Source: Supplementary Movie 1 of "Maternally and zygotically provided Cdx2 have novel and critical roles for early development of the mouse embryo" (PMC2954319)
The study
The authors lower the transcription factor Cdx2 in mouse embryos from just after fertilization, follow their development in culture before implantation, and compare them with controls.

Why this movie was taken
To follow every cell of a treated embryo. The zygote was injected with double-stranded RNA against Cdx2, plus DsRed mRNA as an injection marker (not displayed here). Left panel: DIC view of the embryo. Right panel: 3D reconstruction from SIMI Biocell tracking; each ball is the centre of one cell's nucleus, red for a live cell, white for any cell that has just died or is about to die. By the methods, stacks of 15 planes were taken every 15 min for about 72 h, starting at the late 2-cell stage. No clock or scale bar is visible in the frames seen.

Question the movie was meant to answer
How do cell number, cell divisions, cell survival and embryo shape change over time in an embryo treated against Cdx2 from the zygote stage?

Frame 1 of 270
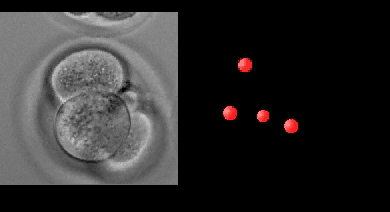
The blastomeres of a preimplantation mouse embryo divide inside the zona pellucida without growing, so each cleavage makes smaller cells. In normal embryos, they flatten together and polarize at the 8-cell stage. Later divisions produce inner cells and an outer layer that becomes trophectoderm, the epithelium that seals itself with tight junctions and pumps in fluid to form the blastocyst cavity. Cdx2 supports trophectoderm identity and epithelial integrity, while inner cells maintain pluripotency genes such as Oct4 and Nanog. Double-stranded RNA injected into the zygote should destroy Cdx2 transcripts, including any maternal supply, so the movie can test whether cleavage, survival, compaction or cavity formation depends on Cdx2.

The embryo is now at the 4-cell stage: tracking places four nuclei, all scored live. Three blastomeres are clear in DIC, and the fourth probably lies at another depth, overlapped by the large central cell; the smaller nuclear marker probably reflects depth rather than a smaller nucleus. The cells are still rounded, with distinct boundaries and granular cytoplasm, so they have not compacted. A small body wedged between them is probably a polar body. At this point the treated embryo has reached four cells with no visible sign of death; nothing yet reveals a Cdx2 effect.

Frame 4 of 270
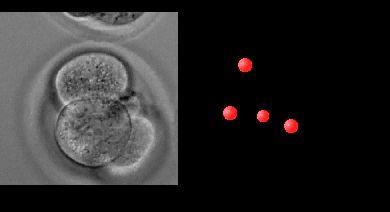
The treated embryo stays in interphase of the 4-cell stage: no blastomere rounds up for mitosis or forms a cleavage furrow, and tracking still scores four live nuclei. If each frame is one 15-minute time point, about 45 minutes have passed. That is short against a 4-cell cycle, which usually lasts around 10 to 12 hours in mouse, so the lack of division is expected and does not suggest arrest.

The blastomeres keep their smooth outlines and distinct borders. Adhesion therefore has not begun to flatten them together, as expected before the 8-cell stage. Their cytoplasmic granules rearrange slightly, probably through ordinary organelle movement plus small focus changes. The whole embryo shifts a little with its zona, while the nuclear markers hold their places, so this drift is not cell migration. No Cdx2-dependent defect is visible yet.

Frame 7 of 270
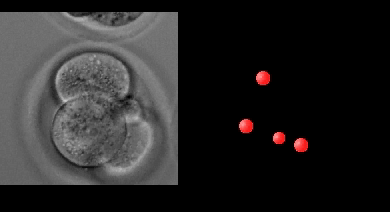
The treated embryo remains in interphase of the 4-cell stage. Tracking still scores four live nuclei, and no blastomere rounds up or furrows. At one 15-minute time point per frame, about 90 minutes have now passed since the start, still well within a normal 4-cell cycle.

The blastomeres settle slightly against one another. The large central cell slides a little beneath the upper one, while the small body beside it comes into clearer view as a rounded profile, supporting its identity as a polar body. It has no nuclear marker of its own, so it is not counted as a blastomere. The four nuclear markers shift mostly as a group, much farther than the cells do in DIC, so most of that shift probably comes from the reconstruction view. The remaining change, two nuclei drawing closer in projection, could reflect a small tilt of the embryo or nuclei moving within their cells. Borders stay distinct, so compaction has not begun, and nothing yet points to a Cdx2 effect.

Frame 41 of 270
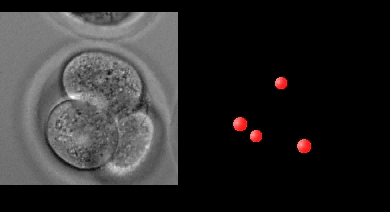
The treated embryo is still in the 4-cell stage, but its blastomeres are slowly shifting into a new arrangement. No cell divides or dies, and all four nuclei are scored live. The hidden fourth nucleus steadily approaches that of the large lower blastomere in projection while separating from the nucleus of the lateral cell. In DIC, the upper cell tilts and the lateral cell becomes more exposed. The upper nucleus's smaller marker suggests that it now lies deeper. Together these changes fit a slow tilt of the embryo within its zona, probably combined with blastomeres sliding over one another while adhesion is still weak. Active migration is not needed to explain them.

At 15 minutes per frame, the embryo has spent about 10 hours at four cells since the movie began, so the next cleavages should be near. No rounding or furrow marks mitosis yet, but this is too early to call a delay. Free cell surfaces remain convex, without compaction.

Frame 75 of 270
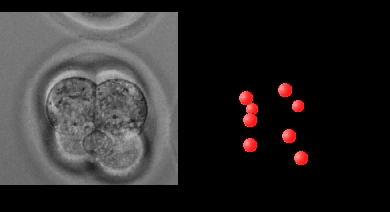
The treated embryo completes its third cleavage without losing a cell: tracking rises one nucleus at a time from four to eight, all live. The large lower blastomere and its hidden neighbour apparently divide first, and the upper and lateral cells follow. At 15 minutes per frame, the first cell has split by about 10.75 hours and the eighth nucleus is scored at 12.5 hours, so all four divide within about 2 hours. This modest asynchrony is usual in mouse embryos. The 4-cell stage lasted at least 10.75 hours, but its full length is unknown because the movie begins within it.

For the next 6 hours or so, the eight cells stay in interphase while they pack together. The two upper blastomeres press into a straight, broad contact, and the gap above the lower cells closes. This is probably E-cadherin adhesion and cortical tension starting compaction, though deep clefts and convex free surfaces show it is incomplete. Nuclei within sister pairs change their spacing, probably through cell sliding plus embryo tilt. The small round body between the lower cells may be a polar body or a blastomere cut off-centre. No Cdx2-dependent defect is visible yet.

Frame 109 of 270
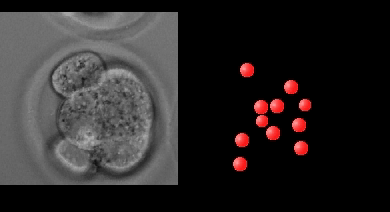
The treated embryo compacts during the long 8-cell interphase, then begins its fourth cleavage. Adhesion first spreads the cell contacts: the clefts become shallow and the borders fade over about 6 hours, while eight live nuclei keep roughly their places. Known E-cadherin contacts and cortical tension probably drive this, so compaction is at least largely achieved despite the treatment.

In the last 2 hours, an upper cell rounds out of the compacted mass. A cleft then cuts beneath it as its nucleus moves outward and a ninth nucleus joins the central ones, so it has probably divided into an outer daughter and one nearer the centre. Half an hour later tracking reaches 11 live nuclei, which implies three divisions; two nuclei now lie near the rounded cell on the same flank. Mitotic rounding, which normally loosens contacts briefly, probably explains these bulges; lasting adhesion loss would require them to stay out.

The 8-cell stage lasted nearly 14 hours from the last third cleavage to the first fourth, about twice the 7 hours in wild-type embryos filmed by another group (PMC8096435). Strain, culture and imaging differ, so this is slow development rather than evidence of a Cdx2 effect. Two central nuclei may be inside cells, but this projection cannot show that.

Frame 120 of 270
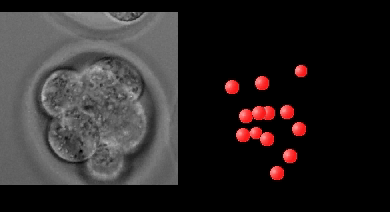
The treated embryo continues an asynchronous fourth cleavage: live nuclei rise from 11 to 12 to 13 in about 2.75 hours, with no deaths. One blastomere rounds out of the compacted mass before its nucleus is replaced by two. One daughter nucleus stays near the surface while the other moves toward the projected centre, possibly an inner-outer division, but depth is unknown. A second cell then sharpens its outline, and two adjacent nuclei appear in it. If all five divisions since the 8-cell stage are fourth cleavages, three 8-cell blastomeres have yet to divide.

Mitotic rounding probably explains the bulging of these two cells. However, the upper cell that was probably the outer daughter of the first division still protrudes about 3.5 hours later, so rounding alone no longer explains it; weak re-adhesion after division is possible. Clefts have deepened overall. Normal embryos also loosen during this cleavage, so this is not yet a Cdx2 defect. Cells and nuclei also turn together, suggesting whole-embryo rotation within the zona.

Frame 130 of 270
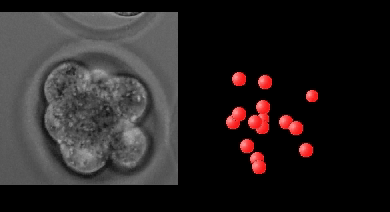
The treated embryo continues its asynchronous fourth cleavage, rising from 13 to 15 live nuclei over about 2.5 hours without a death. The large lateral blastomere divides first: a smaller, rounded daughter is pushed outward across a deep cleft, while another nucleus joins the central cluster. This could place one daughter inside and one outside, although projection cannot prove it. Later, another nucleus is replaced by a close pair; the darkly granular central cell, sharply rounded until shortly before, may be the one dividing. If all seven divisions are fourth cleavages, one 8-cell blastomere remains, so division is proceeding, though spread over at least 5 hours.

Loosened contacts persist. The outward daughter makes some contact again by the end but remains rounded, and the earlier upper bulge has not flattened back. Mitotic rounding probably contributes, but slow re-adhesion is possible; without a control, this is not evidence of a Cdx2 effect. Nuclei and cell outlines again turn together, supporting whole-embryo rotation. No cavity has formed, as expected at this stage.

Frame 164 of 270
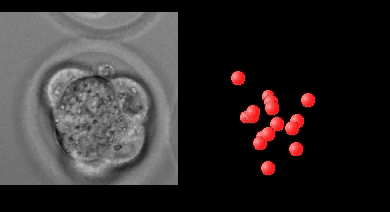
The treated embryo finishes its fourth cleavage, then re-compacts during the 16-cell interphase. Live nuclei rise from 15 to 16 within about an hour, which accounts for the last undivided 8-cell blastomere, and the count then holds for more than 7 hours without a death. The whole fourth wave took almost 7 hours, against about 4 in wild-type embryos filmed by another group, where the following 16-cell pause lasted 5 to 6 hours (PMC8096435). Development therefore looks slow, but a pause of this length is not an arrest.

After a quick early tilt, the outer cells spread slowly against their neighbours. The border between the two large central cells fades first; in the last few hours the lateral cleft becomes shallow and the once-rounded daughter flattens into the mass. Restored E-cadherin adhesion and cortical tension probably drive this, so the earlier bulges reflected slow re-adhesion rather than lasting adhesion loss. The upper cells still protrude slightly.

A small granular body beside the embryo has no nuclear marker, so it is probably a polar body or fragment. No cavity is visible; wild-type embryos open one only after the fifth cleavage has begun (PMC8096435), so its absence is not yet a Cdx2 defect.

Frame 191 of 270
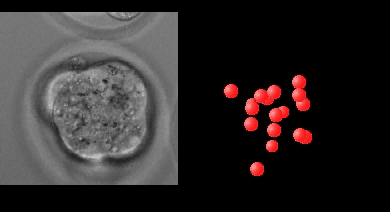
The treated embryo spends most of this 6.75-hour interval in the 16-cell interphase, compacts further, then apparently begins its fifth cleavage. Live nuclei stay at 16, some overlapping, until a 17th appears about 1.25 hours before the end, with no deaths. The first fourth-cleavage divisions came about 20 hours earlier. In wild-type embryos filmed by another group, this interval was close to 10 hours (PMC8096435), so a slowed cell cycle is plausible; Cdx2 depletion could cause it, but so could imaging or culture stress, and only controls can separate these.

Outer cells gradually spread over their neighbours: internal borders fade, the lateral cleft nearly closes, and the protruding upper cell finally settles to a shallow bulge. Cell adhesion and cortical tension therefore still work, although a late, rapid rotation of the nuclei and outline may hide part of that bulge. No cavity is visible, as expected with the fifth cleavage only just starting, so trophectoderm pumping and sealing remain untested.

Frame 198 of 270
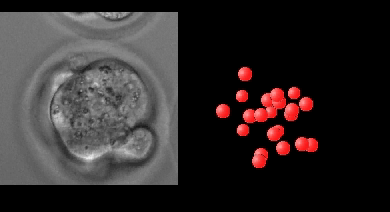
The treated embryo enters a quick burst of its fifth cleavage. About 17 visible live nuclei become 19, then about 21, within 1.75 hours, with no deaths. Overlap makes the count approximate, but roughly five of the 16 cells have now divided. The earlier pause was therefore a long 16-cell interphase, not an arrest, though the cycle still looks slow.

At the lower flank, a cell that had been flattened into the mass swells outward over about 30 to 45 minutes and ends as a rounded protrusion behind a deep cleft. Mitotic rounding, or re-rounding just after division, probably explains this speed. A close pair of live nuclei lies on that flank, but the pair predates the bulge, so it does not prove that this cell has just divided. Elsewhere the outline stays smooth, so adhesion loosens locally. The bulge is granular cytoplasm rather than clear fluid. No cavity is visible, so trophectoderm sealing and pumping remain untested.

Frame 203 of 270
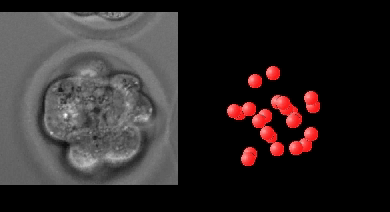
The treated embryo rapidly loosens its compacted shape while the fifth cleavage continues. Over about 75 minutes, visible live nuclei rise from about 21 to at least 22, probably 23, without a death. On the flank opposite the left-hand cluster, one nucleus gives way to a close pair that separates within two time points, as expected of new sister nuclei.

Loosening is no longer confined to one cell: several outer cells bulge and clefts cut into the formerly smooth outline, including around the dividing flank. The earlier protruding cell meanwhile broadens its contact with the mass, so some adhesion is re-forming. Mitotic rounding probably drives much of this, but the bulging seems broader than the few visible divisions, so weak junctions or cortical tension in the outer layer are possible; Cdx2 loss could contribute, but needs a control. Cells and nuclei also turn together, which exposes some lobes by rotation. No cavity is visible.

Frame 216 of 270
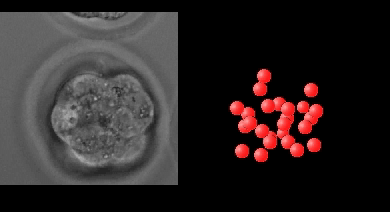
The treated embryo re-compacts as its fifth cleavage continues more slowly. Over about 3.25 hours, visible live nuclei rise from about 23 to at least 25, so roughly nine of the 16 cells have divided, and none has died. Overlap and a steady turning of the embryo spread the nuclei apart in projection, so not every newly exposed nucleus marks a division.

The outer cells rejoin the mass in two steps: the small lobes on the right flank merge within about 30 minutes, partly through rotation, then the deep left-hand cleft becomes shallow over the next few hours. The recent loosening was therefore mostly reversible, weakening the idea of lasting junction failure, though outer cells still bulge.

A small ring-shaped structure in the left-hand outer cell could be a vacuole or nucleus, but no cavity is visible. The first fifth cleavage came about 7.5 hours ago. Wild-type embryos start their cavity after the first divisions of this wave, and myosin mutants with too few cells do so without delay (PMC8096435), so low cell number alone need not hold it back. Delayed or failed sealing and pumping is now plausible, but general slow development could also explain it.

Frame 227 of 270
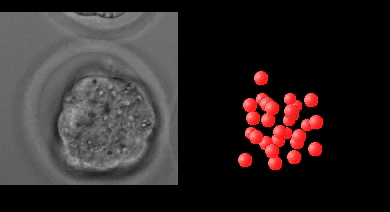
The treated embryo re-compacts into an almost smooth ball while its fifth cleavage nears completion. Over about 2.75 hours, visible live nuclei rise from about 25 to 27 or 28, with no deaths, so roughly 11 or 12 of the 16 cells may have divided. Overlap and continued turning of the nuclei make this approximate.

The cleft between the two upper outer cells becomes shallow steadily, then disappears, and the lower right lobe blends into its neighbours; small notches remain along the lower edge. Cell adhesion and cortical tension can therefore still restore a compact surface, which further weakens the idea of lasting adhesion failure.

Small droplets and dark granules stand out more, probably lipid or vesicles, although rotation or focus may expose them. The ring in the left-hand outer cell fades without enlarging, so it gives no sign of becoming a cavity. At about 56 hours and near 28 cells, absent cavitation looks increasingly late, but slow development remains an alternative to failed trophectoderm sealing or pumping.

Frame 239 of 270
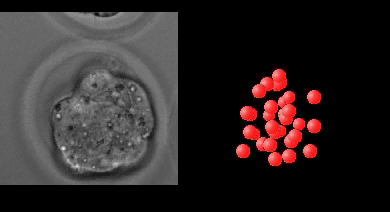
The treated embryo keeps dividing, and its compacted surface loosens again on one side. Over about 3 hours, visible live nuclei rise from about 28 to 30, with no deaths scored. The outlying upper nucleus gives way to a close pair within about an hour. Near the end, another nucleus shifts toward that flank, where a second pair appears, probably through another division. Most of the fifth cleavage therefore seems complete, though early sixth divisions cannot be excluded without lineages.

The upper cell region begins to bulge around the time of the first pair and stands out over the next hour. A neighbouring cell then rounds up but flattens into the mass within about 30 minutes, while the upper lobe persists with a shallower cleft. Mitotic rounding and re-adhesion probably explain this local cycle, so the earlier smooth surface was temporary. Granules and droplets fill the cells, but no fluid cavity is visible at about 59.5 hours. Near 30 cells, low cell number alone explains this less well; impaired trophectoderm sealing or pumping becomes more plausible, though slow development remains possible.

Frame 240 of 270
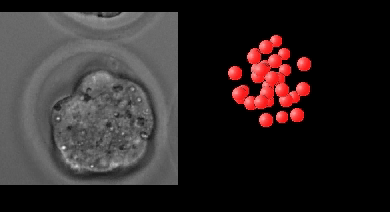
The treated embryo does not visibly divide or lose a cell in this 15-minute step: about 29 or 30 live nuclei can be distinguished in both frames, with overlap, and none is scored dead or dying. The nuclei jump together by about 40% of the embryo's width, with little or no turning, while the embryo, its zona and its edge droplets stay put in DIC. The jump is therefore a change in the tracking coordinates, not cell movement.

The upper cell region keeps its rounded bulge beside a shallow cleft. It neither flattens into the mass nor separates, so re-adhesion there is slow or paused over this short interval. Some dark granules along the cleft stand out more, probably through vesicle movement or a small focus change. No fluid cavity is visible at roughly 60 hours, but this brief step cannot separate failed trophectoderm sealing or pumping from slow development.

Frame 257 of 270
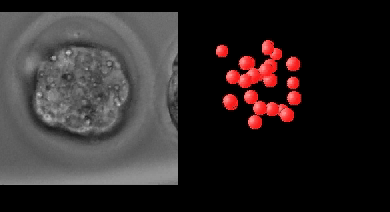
The treated embryo now begins losing cells, the first deaths scored in the movie. Over about 4.25 hours, visible nuclei fall from about 30 to 23 or 24. One inner-projecting nucleus is scored dying at about 60.5 hours. Half an hour later four more are scored together, two close together on one flank and two on the lower opposite side, and all four are gone at the next time point; these five marks account for most of the fall. About two hours later the outlying nucleus and two central ones are scored. At least one central marker then disappears, but the outlying one is scored live again by the end, so the later toll is uncertain.

The first mark coincides with an abrupt displacement of the whole field, zona and neighbours included. The nuclei had made a matching jump about 45 minutes earlier, so tracking may run ahead of the DIC here. Physical disturbance of the dish or a break in recording could therefore contribute to the losses.

An out-of-focus rounded body emerges at the left flank, near the outlying nucleus, and stays outside the mass; it is probably a detached cell or fragment. Meanwhile the upper bulge sinks in, and a lobe opposite it swells for about an hour before flattening. The survivors still cohere in a slightly smaller mass.

Apoptosis is likely but unproven. Embryos lacking maternal and zygotic Cdx2 also lose cells at the morula stage (PMC4319684), but culture and imaging stress remain possible causes here. No cavity is visible at about 64 hours, and slow growth alone no longer explains this embryo.

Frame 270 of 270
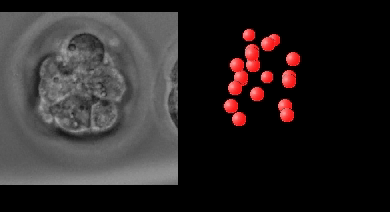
The treated embryo continues to lose cells and now loses its compacted form. Over about 3.25 hours, visible nuclei fall from roughly 23 to 18 or 19, with no clear division. The outlying nucleus is scored dying, then live, then vanishes from that position. Others disappear without a visible mark, so some losses may be overlap or lost tracking.

The embryo loosens first at its lower edge. One upper cell then rounds out within about an hour and stays protruding for nearly two more, longer than mitotic rounding usually lasts; its darker cytoplasm suggests stress or early death. Clefts and straight borders then sharpen between the remaining cells. Failing junctions or falling cortical tension probably underlie this, so the earlier re-compaction did not rule out a later, lasting adhesion failure.

The embryo ends at about 67 hours without a visible blastocyst cavity: it cleaved and compacted, but later lost cells and cohesion. This fits defective trophectoderm after Cdx2 depletion, but culture or imaging stress could contribute; controls must decide.

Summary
The early mouse embryo cleaves without growing, compacts through cell adhesion and cortical tension, then normally builds an outer trophectoderm that seals and pumps fluid into a cavity. This treated embryo began with four rounded cells. At 15 minutes per frame, it went from four to eight cells between about 11 and 12.5 hours and compacted over the next half day. It divided asynchronously from about 26 hours and reached 16 cells by about 33 hours.

It re-compacted during a long 16-cell interphase. Fifth cleavages began at about 46 hours, and live nuclei peaked near 30 at about 59 to 60 hours. Loosening during divisions was mostly reversed, leaving an almost smooth ball at 56.5 hours. Deaths were scored from about 60.5 hours, five within half an hour, and visible nuclei fell to 23 or 24 by 64 hours. By 67 hours, 18 or 19 remained in a loosened, lobed mass. No blastocyst cavity was ever visible.

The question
The movie answers this partly. In this embryo, cell number rises from 4 (frame 1) to 8 (by frame 75), 16 (by frame 164) and about 30 (frame 239), then falls to 18 or 19 (frame 270). No death is scored until frame 243. The embryo compacts (frames 109, 164 and 227), then loosens with a persistently rounded cell (frame 270), without a visible cavity.

In the paper's rescue movie, an embryo given Cdx2 mRNA with the double-stranded RNA compacted, opened a cavity at roughly 30 nuclei and kept it with no death scored, which supports a Cdx2 effect. Movie 3, with the same treatment as here, did form a cavity before losing cells and shrinking, so an absent cavity is not the only outcome. Overlapping nuclei and imperfect synchrony between tracking and DIC make late counts and timing approximate, and Cdx2 was not measured in this movie.

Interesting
1. The interval between the first fourth and first fifth cleavages was about 20 hours, and the 8-cell stage nearly 14; wild-type embryos elsewhere took about 10 and 7 (PMC8096435). The rescued embryo's successive cycles were about equal, whereas here the 16-cell cycle was a third longer than the one before. Cdx2 depletion may slow the cycle, or phototoxicity or culture may. Confidence in the delay is moderate, in its cause low. Compare lineage-resolved cycle lengths with control-dsRNA embryos and Cdx2 rescue under identical imaging.

2. Compaction repeatedly recovered after division, then failed during the death phase. The adhesion machinery may work initially but not be maintained, or dying cells may disrupt it. Confidence in the sequence is high, in the mechanism low. Image E-cadherin, ZO-1 and myosin live, with and without caspase inhibition.

3. Scored deaths began as the whole field was abruptly displaced. Movie 3 shows a similar displacement with deaths scored around it, but the rescued embryo passed through one with no death scored. Depleted embryos may be fragile to disturbance, may have been due to die then, or may have been harder to track across a break. Confidence in the coincidence is high, in its meaning low. Repeat with undisturbed imaging and a live caspase reporter, and apply a deliberate small disturbance to depleted and control embryos.

